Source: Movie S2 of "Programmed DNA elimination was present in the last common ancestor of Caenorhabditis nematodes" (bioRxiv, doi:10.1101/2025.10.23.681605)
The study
The authors sequence free-living Caenorhabditis species and, in one of them, C. auriculariae, use DNA FISH and live imaging of early embryos to ask whether all cells keep the same chromosomal DNA as the embryo develops.

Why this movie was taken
It follows chromosomes live in an embryo filmed from the 8-cell stage; a companion movie starts at the 4-cell stage. The embryo is from transgenic strain SA1864, which expresses GFP::Histone H2B under the ubiquitous eft-3 promoter, so chromatin appears bright on a dark background. No other treatment is stated. An 8-cell embryo contains somatic cells and one germline precursor, P3; the cells are not labelled in the frames. Single greyscale panel, spinning disc confocal, 60X objective. Z-stacks were taken at 1 µm steps every 1 min; the printed clock runs from 0 to 44 min. How the stacks were turned into frames is not stated. A scale bar is drawn without a printed length (10 µm in the related figure).

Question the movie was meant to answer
How do the chromosomes look and behave as the cells of this embryo divide, and is it the same in every cell?

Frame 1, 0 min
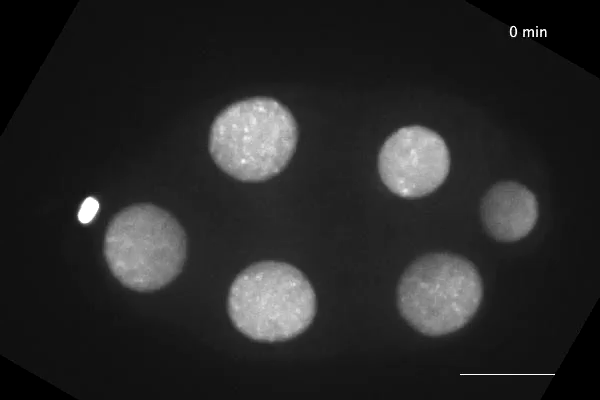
This early *C. auriculariae* embryo is dividing its cytoplasm into somatic founder cells and one germline precursor, P3. GFP::Histone H2B is incorporated into nucleosomes, so it reports where chromatin lies and how compact it is, though not which sequences are present. *Caenorhabditis* chromosomes are holocentric: kinetochores form along their length, so even broken pieces can often attach to the spindle and segregate. In nematodes with programmed DNA elimination, such as *Ascaris*, somatic precursors break their chromosomes and leave some DNA behind at mitosis, while the germline keeps it. The coming divisions test whether every cell here delivers all its chromatin to its daughters.

For now, the visible cells are between divisions. Six round, smooth-edged nuclei hold chromatin spread throughout their volume, with no metaphase plates and no obvious chromatin in the cytoplasm. Several contain bright foci, either compact chromatin domains or the first condensation before mitosis. The very bright, compact body at one end is probably a polar body, which would mark the anterior. The smallest, dimmest and smoothest nucleus, at the opposite end, is a candidate for P3, but its position and size alone cannot prove it, and its dimness could reflect depth. Two of the expected eight nuclei are not visible, perhaps because they lie outside the displayed planes.

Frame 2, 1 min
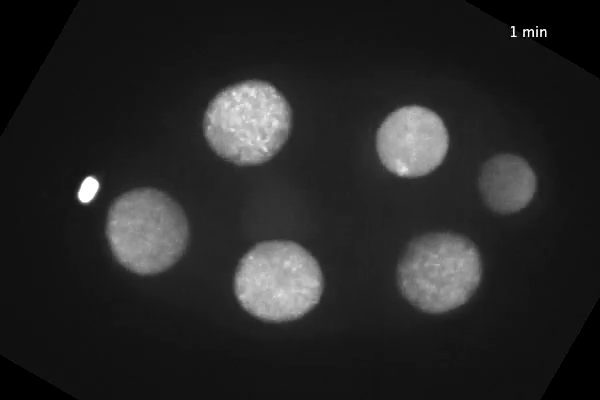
One anterior nucleus appears to be starting to condense its chromatin. The upper nucleus of the anterior group, probably in an AB-lineage cell, has changed from scattered foci to a coarser mesh of short bright strands, while its outline stays round and sharp. This fits early prophase, when condensin begins compacting each chromosome inside an intact envelope. One minute of change is slight, though, and a shift in the sampled planes could add to it. The other nuclei remain finely mottled. If this cell is ahead, the cells are not in strict step, as in *C. elegans*, where AB descendants divide before their posterior neighbours.

In a posterior nucleus, bright chromatin persists near the edge, favouring a real compact domain over noise. The smallest nucleus, the P3 candidate, stays smooth and dim. A faint haze between the anterior nuclei may be one of the missing nuclei out of focus. The polar body and nuclei shift largely together, so this is mainly drift of the whole embryo, not cell migration.

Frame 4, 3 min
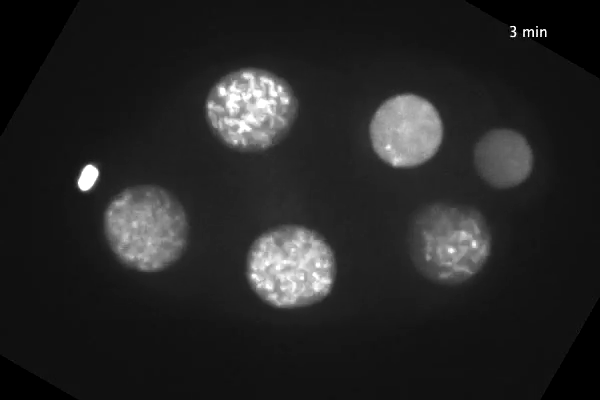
Four of the six visible nuclei are now condensing their chromatin, which confirms that the earlier change in the upper anterior nucleus was early prophase and not a plane shift. That nucleus leads, with short thick rods against a darker nucleoplasm. The nucleus below it has a coarse mesh, and the anterior-most one is only becoming granular. Condensin activated by mitotic kinase is the likely driver. These cells are probably AB descendants, perhaps with a posterior somatic sister lineage, but they are close in time without being in step.

In the lower posterior nucleus, condensed strands fill only one side of a still-round dim disc. The disc is probably unincorporated histone held in by an envelope that still works as a barrier; the lopsidedness could be real chromatin clustering or partial sampling in depth.

The other posterior nucleus and the P3 candidate remain in interphase. The former's edge foci persist without general condensation, so they look like stable compact domains, not the start of prophase. No chromatin is visibly lost yet.

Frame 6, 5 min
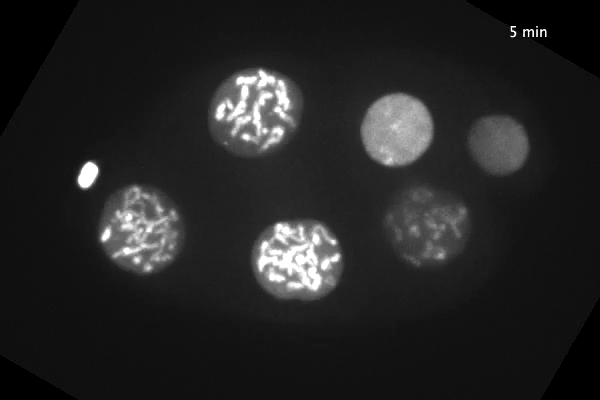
The three anterior cells have now packed their chromatin into separate chromosomes, presumably through condensin, and have reached mid or late prophase. The leading nucleus resolves into thick rods with clear gaps, the one below it into slightly more crowded rods, and the anterior-most goes from granular to distinct thinner threads in two minutes. Their order of progress is unchanged, so they share a fast program at staggered phases. GFP::H2B outside the chromosomes still fills sharp, round discs, so the envelopes probably remain closed and spindle microtubules have not yet captured the chromosomes.

In the lower posterior nucleus, clumps and strands now reach across most of the disc, so the earlier lopsidedness was probably partial depth sampling. Its dimming probably reflects the nucleus leaving focus, not DNA loss. It has also moved anteriorly while the polar body stayed put, suggesting centrosome-driven positioning or cell rearrangement.

The neighbouring posterior nucleus, with its edge foci, and the P3 candidate stay in interphase.

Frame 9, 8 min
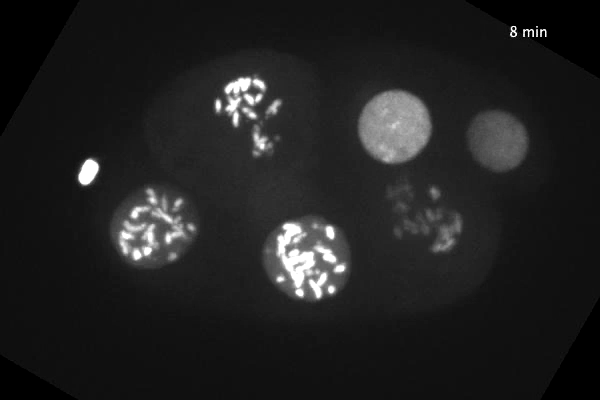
The upper anterior cell and the lower posterior cell have entered prometaphase. Their nuclear envelopes stopped acting as barriers, so the unincorporated GFP::H2B that filled each disc has leaked out and now faintly outlines the whole cell. In the upper cell this took about two minutes, with the disc fading before it vanished. Spindle microtubules can now reach the chromosomes, which lie in uneven clusters with no metaphase plate yet. The lower posterior cell has overtaken the two other anterior cells, whose envelopes still hold while condensin shortens their threads into rods.

The condensing cells show many short rods, probably more than the 12 chromosomes of a typical diploid *Caenorhabditis*, and small dim specks flank one cluster in the upper cell. This could mean that chromosomes are already broken, as in programmed DNA elimination, but overlap, partial depth sampling or a different karyotype could mislead the count. No DNA loss is shown yet.

The P3 candidate and its neighbour remain in interphase.

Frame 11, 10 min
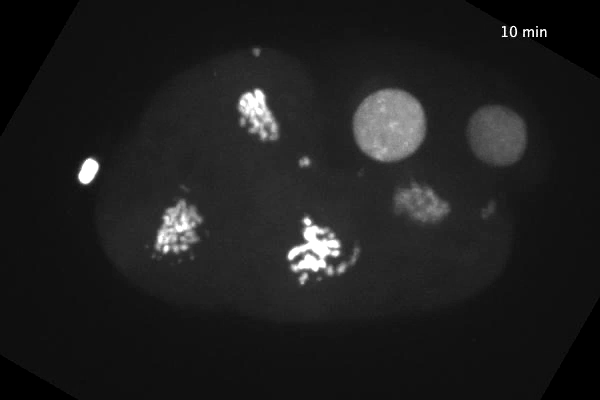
Chromatin is now separating into two populations in the dividing cells: most is gathering on the spindle, while some is left outside it. In the upper anterior and lower posterior cells, the main mass has drawn into an elongated band, probably a forming metaphase plate, while small clumps lie well beyond both ends. Within a minute these clumps moved from the band's edge far outward, almost to the cortex in the upper cell. Pieces without working kinetochores, pushed out of the spindle region, would explain this; late-congressing chromosomes remain possible.

The other two anterior cells lost their envelope barrier by 9 min. In the anterior-most cell the rods then closed into a tight cluster of small grains with fine specks just beyond it, overtaking its neighbour, whose thick rods are still congressing. The grains need not be new breaks: rods gathering end-on look shorter, and they were already short and numerous while the envelopes were closed. Any breakage therefore probably came before or during prophase, and what shows now is the sorting of the pieces.

The P3 candidate and its neighbour remain in interphase, with intact, smooth nuclei.

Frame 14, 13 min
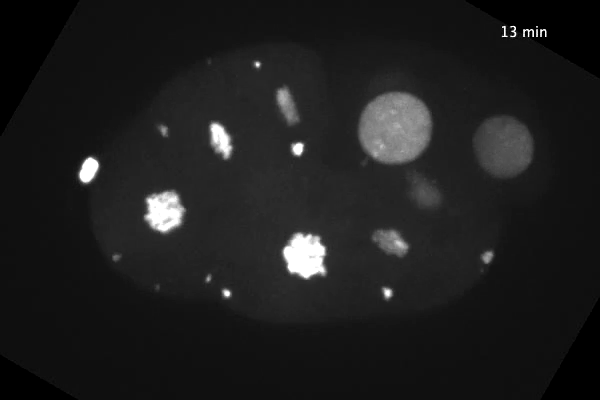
Two cells have now segregated most of their chromatin while leaving some behind. The upper anterior cell tightened its plate at 11 min and had split it into two parallel plates by 12 min, which is anaphase. The lower posterior cell followed by 13 min. The excluded clumps did not travel with either set: they stayed well to the sides of the spindle, roughly in line with the old plate. This makes late congression, which I left open earlier, unlikely. Pieces without enough kinetochore to hold microtubules fit better, as in programmed DNA elimination, though H2B cannot tell which sequences they carry.

The other two anterior cells repeat the sequence later. Their main chromatin packs into compact, round masses, probably metaphase plates seen face-on, while clumps move out toward the cortex, two of them within about a minute in the central cell. Some clumps become rounder and brighter, perhaps by compaction.

The P3 candidate and its neighbour remain in interphase, so neither has yet been tested for loss.

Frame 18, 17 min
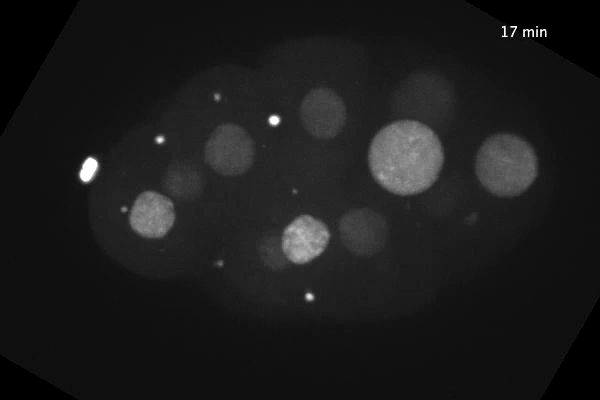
All four dividing cells have finished segregating their main chromatin and rebuilt nuclei, leaving the excluded clumps outside. The anterior-most and central cells entered anaphase by 14 min: each round mass resolved into two overlapping sets, one dimmer and probably deeper, confirming that their plates had been face-on. In the upper anterior and lower posterior cells, which led, daughter plates became smooth ovals by 16 min and round nuclei by 17 min. Envelope reassembly, nuclear import and chromatin decondensation probably drive this swelling; the resulting dilution of GFP::H2B explains much of the dimming, so dimness does not measure DNA loss.

The clumps did not join the new nuclei. Several stayed compact and bright, and one beside the anterior-most nucleus drifted close without merging. Some others faded, through breakdown or movement out of focus. Deepening indentations between cells suggest cytokinesis is enclosing clumps in daughter cytoplasm.

The P3 candidate and its neighbour remain in interphase, still untested.

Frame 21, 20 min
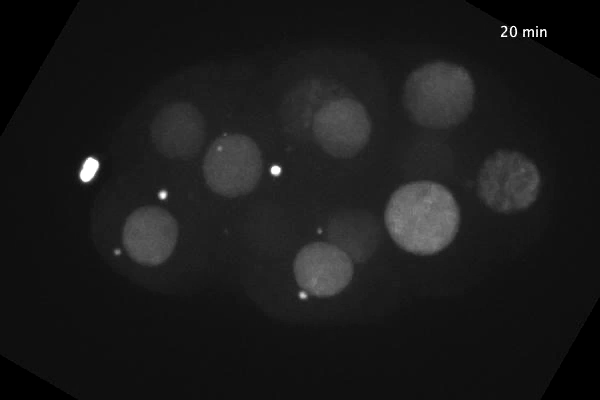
The daughters of the four divided cells are settling into interphase, and the excluded chromatin stays outside their nuclei. The anterior-most and central daughter nuclei widened by about a fifth to a quarter, and their coarse texture became smooth, consistent with nuclear import and chromatin decondensation after mitosis. Several excluded clumps remain compact and bright, showing no such decondensation. The weaker ones have dimmed, through breakdown or loss of focus. Two small specks now overlap a daughter nucleus, but a different depth could explain that.

Clumps and nuclei moved mostly in the same direction while the polar body stayed fixed, so the embryo is probably rolling in its eggshell and carrying the clumps passively. A faint clump expelled by the lower posterior cell has been carried up beside the posterior-most nucleus. The roll also brings two undivided nuclei into view on the trailing side, one large and smooth, one dim and already mottled as in prophase; they are probably the two missing at the start.

The posterior-most nucleus, my P3 candidate, became coarsely patchy from 18 min within a sharp outline, suggesting early prophase. In *C. elegans* P3 divides last at this stage, so this timing weakens the identification; it could instead be a somatic cell such as C.

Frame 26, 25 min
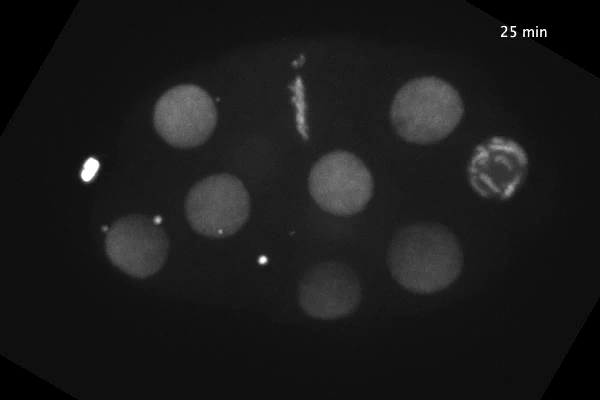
A fifth cell, in mid-embryo near the cortex, is now testing its chromatin on the spindle. Its mottled prophase nucleus came into focus as the embryo rolled. Its threads lost their surrounding disc by about 23 min, as the envelope opened, and formed an edge-on plate within two minutes. Several small clumps flanked the band at 24 min, but most are gone or have joined it by 25 min. One group stays beyond the plate's cortical end, so it may be eliminated DNA or a late congressor; anaphase will decide.

The posterior-most nucleus has packed its chromatin into thick, long strands along the periphery, with its envelope still closed. They look longer than the anterior cells' short rods, probably less fragmented, which partly restores this cell as the P3 candidate, though its two large neighbours remain in interphase.

The older clumps stay compact. One speck slid across a daughter nucleus during the roll, so it probably lies at another depth, outside it.

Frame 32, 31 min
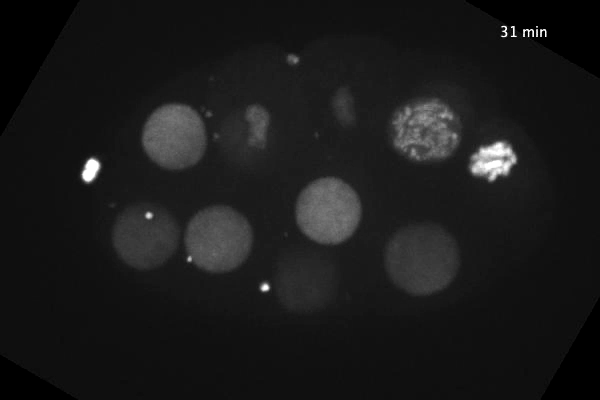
The fifth, mid-embryo cell has now also left chromatin behind. Its plate tightened by 26 min and split into two sets at 28 min, while the clump beyond the plate's end had already moved to the cortex. That clump stayed between the separating sets near a cortical indentation, probably the cleavage furrow, so late congression is now unlikely. By 31 min both sets have softened and dimmed as nuclei re-form, although focus loss contributes.

The posterior-most cell behaves differently. Its thick rods lost their surrounding disc around 28 min, as the envelope opened, and gathered within a minute or two into one compact, very bright cluster. It sheds no visible fragments, unlike the earlier cells at prometaphase; the one faint clump between it and its upper neighbour was already there by 27 min, before its envelope opened, so it probably came from an earlier division. This strengthens the P3 identification and suggests unbroken chromosomes, but there is no clear plate or anaphase yet, and fragments could lie at other depths.

Its upper neighbour entered prophase, turning granular by 29 min and threadlike by 31 min. If the posterior-most cell is P3, it is not the last to divide here.

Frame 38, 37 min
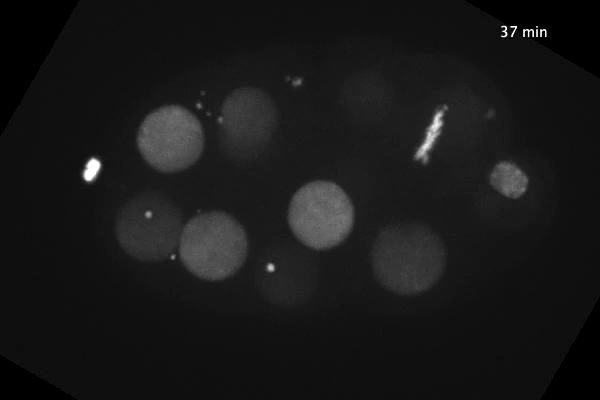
The posterior-most cell, my P3 candidate, has now divided without leaving any obvious chromatin behind. Its compact cluster split into two sets by 33 min, one dimmer and probably deeper, and no new clumps lie between or beside them like those left by the five earlier cells. By 37 min the brighter set has rounded into a small nucleus as its chromatin decondenses, while its sister has nearly left focus. Retention of the whole genome, as expected in a germline precursor, fits best, although small pieces could lie out of the sampled planes.

Its upper neighbour condensed its threads into many short, thick rods by 33 min, like the earlier somatic cells and unlike the P3 candidate's fewer, longer strands. It lost its envelope barrier by 35 min and aligned a thin edge-on plate by 37 min. Small lumps now project from both ends of that plate, either late congressors or pieces about to be excluded; anaphase will decide. The faint clump between these two cells was there before either opened its envelope, so it came from neither division.

The fifth cell's daughters have rebuilt rounded nuclei, with its excluded clump still outside. The lower posterior neighbour remains in interphase.

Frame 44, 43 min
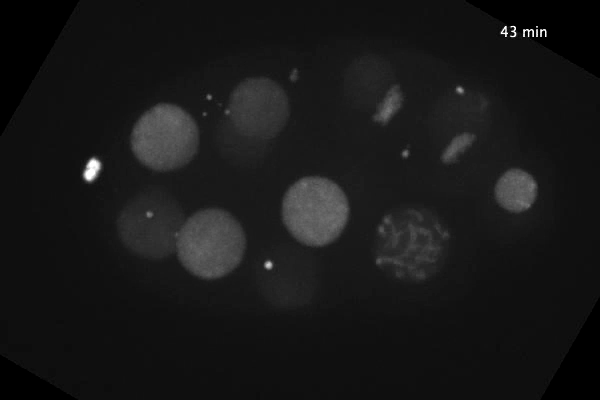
The posterior-most cell's upper neighbour has now expelled chromatin too. Between 37 and 38 min, the small lumps at both ends of its plate became separate clumps, one travelling far toward the cortex within that minute while the other stayed close. The plate tightened at 39 min and split by 40 min, with both clumps staying in line with the old plate while the two sets moved apart and later softened. Six dividing cells have now left chromatin behind, and only the P3 candidate has not, as expected if somatic cells eliminate DNA and the germline keeps it.

The P3 candidate's visible daughter nucleus has rounded up and widened by about a fifth, with a few bright edge foci. These could be compact domains that the germline retains, but the undivided P3 candidate looked smooth, and young daughter nuclei in the companion 4-cell movie also show foci, so they may only mark recent exit from mitosis.

The lower posterior neighbour has begun prophase: faint threads at 39–40 min became long, curved strands inside a still-round nucleus. Its plate has yet to show whether it loses DNA.

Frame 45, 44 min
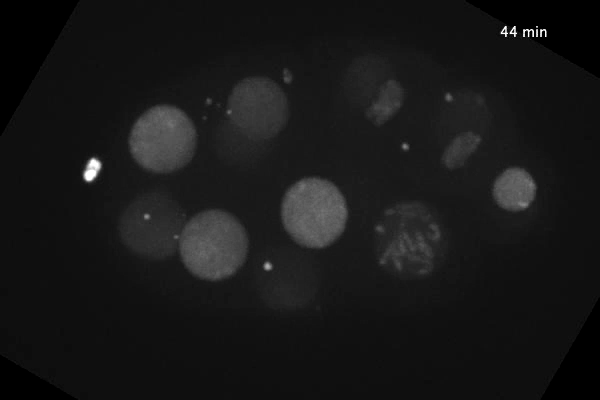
The upper posterior neighbour is rebuilding its daughter nuclei without the excluded chromatin. In one minute both bar-like sets broadened into dimmer, still mottled ovals, consistent with envelope reassembly and early decondensation. The two clumps between them stay compact and both moved inward toward the midpoint between the daughters, perhaps carried by the cleavage furrow, though no membrane is labelled.

In the lower posterior neighbour, the long, curved strands now look shorter and straighter, probably through continued condensation, although a slightly different depth could contribute. A faint disc still surrounds them, so the envelope is probably closed. The movie ends before this cell's plate can show whether it loses DNA.

The P3 candidate's daughter keeps its bright edge foci. Six cells have excluded chromatin and only this lineage visibly has not, which supports somatic DNA elimination with germline retention. H2B cannot identify the lost sequences. None of the older clumps visibly merges with a nucleus, although some overlap one in projection, so their fate is still open.

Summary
Cells of this *C. auriculariae* embryo divide in staggered order, and most leave part of their chromatin behind. GFP::H2B shows condensation starting in the anterior cells by 1–3 min. By 5–8 min, short, numerous rods fill intact nuclei, so any breakage probably precedes spindle attachment. After the envelopes open (8–9 min), most chromatin gathers on plates while small clumps move outward before anaphase, some nearly to the cortex within a minute. Four cells, probably the AB descendants, enter anaphase at 12–14 min and rebuild nuclei by 17 min without the clumps. In *Ascaris*, eliminated regions have little CENP-A and kinetochore (PMC9071541); the same could explain this exclusion, but neither is labelled here. A fifth, mid-embryo cell repeats the process, with anaphase at 28 min. The posterior-most cell, the P3 candidate, condenses fewer, longer strands, gathers them into one compact cluster and divides by 33 min, shedding no visible clumps. Its upper neighbour forms short rods, expels clumps at 37–38 min and splits by 40 min. The lower neighbour is still in prophase at 44 min, while several older clumps remain compact.

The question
The movie answers this partly. Chromosomes do not behave the same in every cell. Six cells condense, align and segregate most of their chromatin but exclude some (8–14, 24–31 and 37–44 min; persistent clumps at 17, 31 and 44 min). One cell, probably P3, segregates without visible loss (long strands at 25–27 min, compact cluster at 31, anaphase by 33, rounded daughter at 44); the faint clump near it predates its division. In the companion movie, four cells of a 4-cell embryo divide with long chromosomes and no visible clumps, so the loss probably begins at the divisions filmed here. This supports somatic DNA elimination with germline retention. The limits are that P3 is inferred from position, size and behaviour, its second daughter nearly left focus, small pieces could lie outside the displayed planes, and the last cell remains untested. H2B cannot identify the lost sequences or prove breakage.

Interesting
1. The P3 candidate divides before two larger posterior neighbours, whereas *C. elegans* P3 divides last at this stage. The division order may have evolved, or the cell may be misidentified. I am confident of the order, moderately of the identity. Lineage tracing with a P-granule marker would test both.

2. Excluded clumps stay compact for about 30 min while nearby nuclei decondense. In *Ascaris*, eliminated DNA is sequestered in micronuclei and apparently degraded by autophagy (PMC9071541); whether these clumps gain an envelope is not shown, and those that faded may have been degraded or left focus. I am confident that several persist, unsure why. Lamin, nuclear-pore and import reporters, with longer filming, would help.

3. Excluded pieces leave the plate for the cortex before anaphase, whereas in *Ascaris* they stay at the metaphase plate during anaphase (PMC9071541). Forces pushing chromatin away from the spindle, or cytoplasmic flow, could carry them. I am confident of the movement, not the cause. Imaging microtubules and kinetochores with H2B would test it.

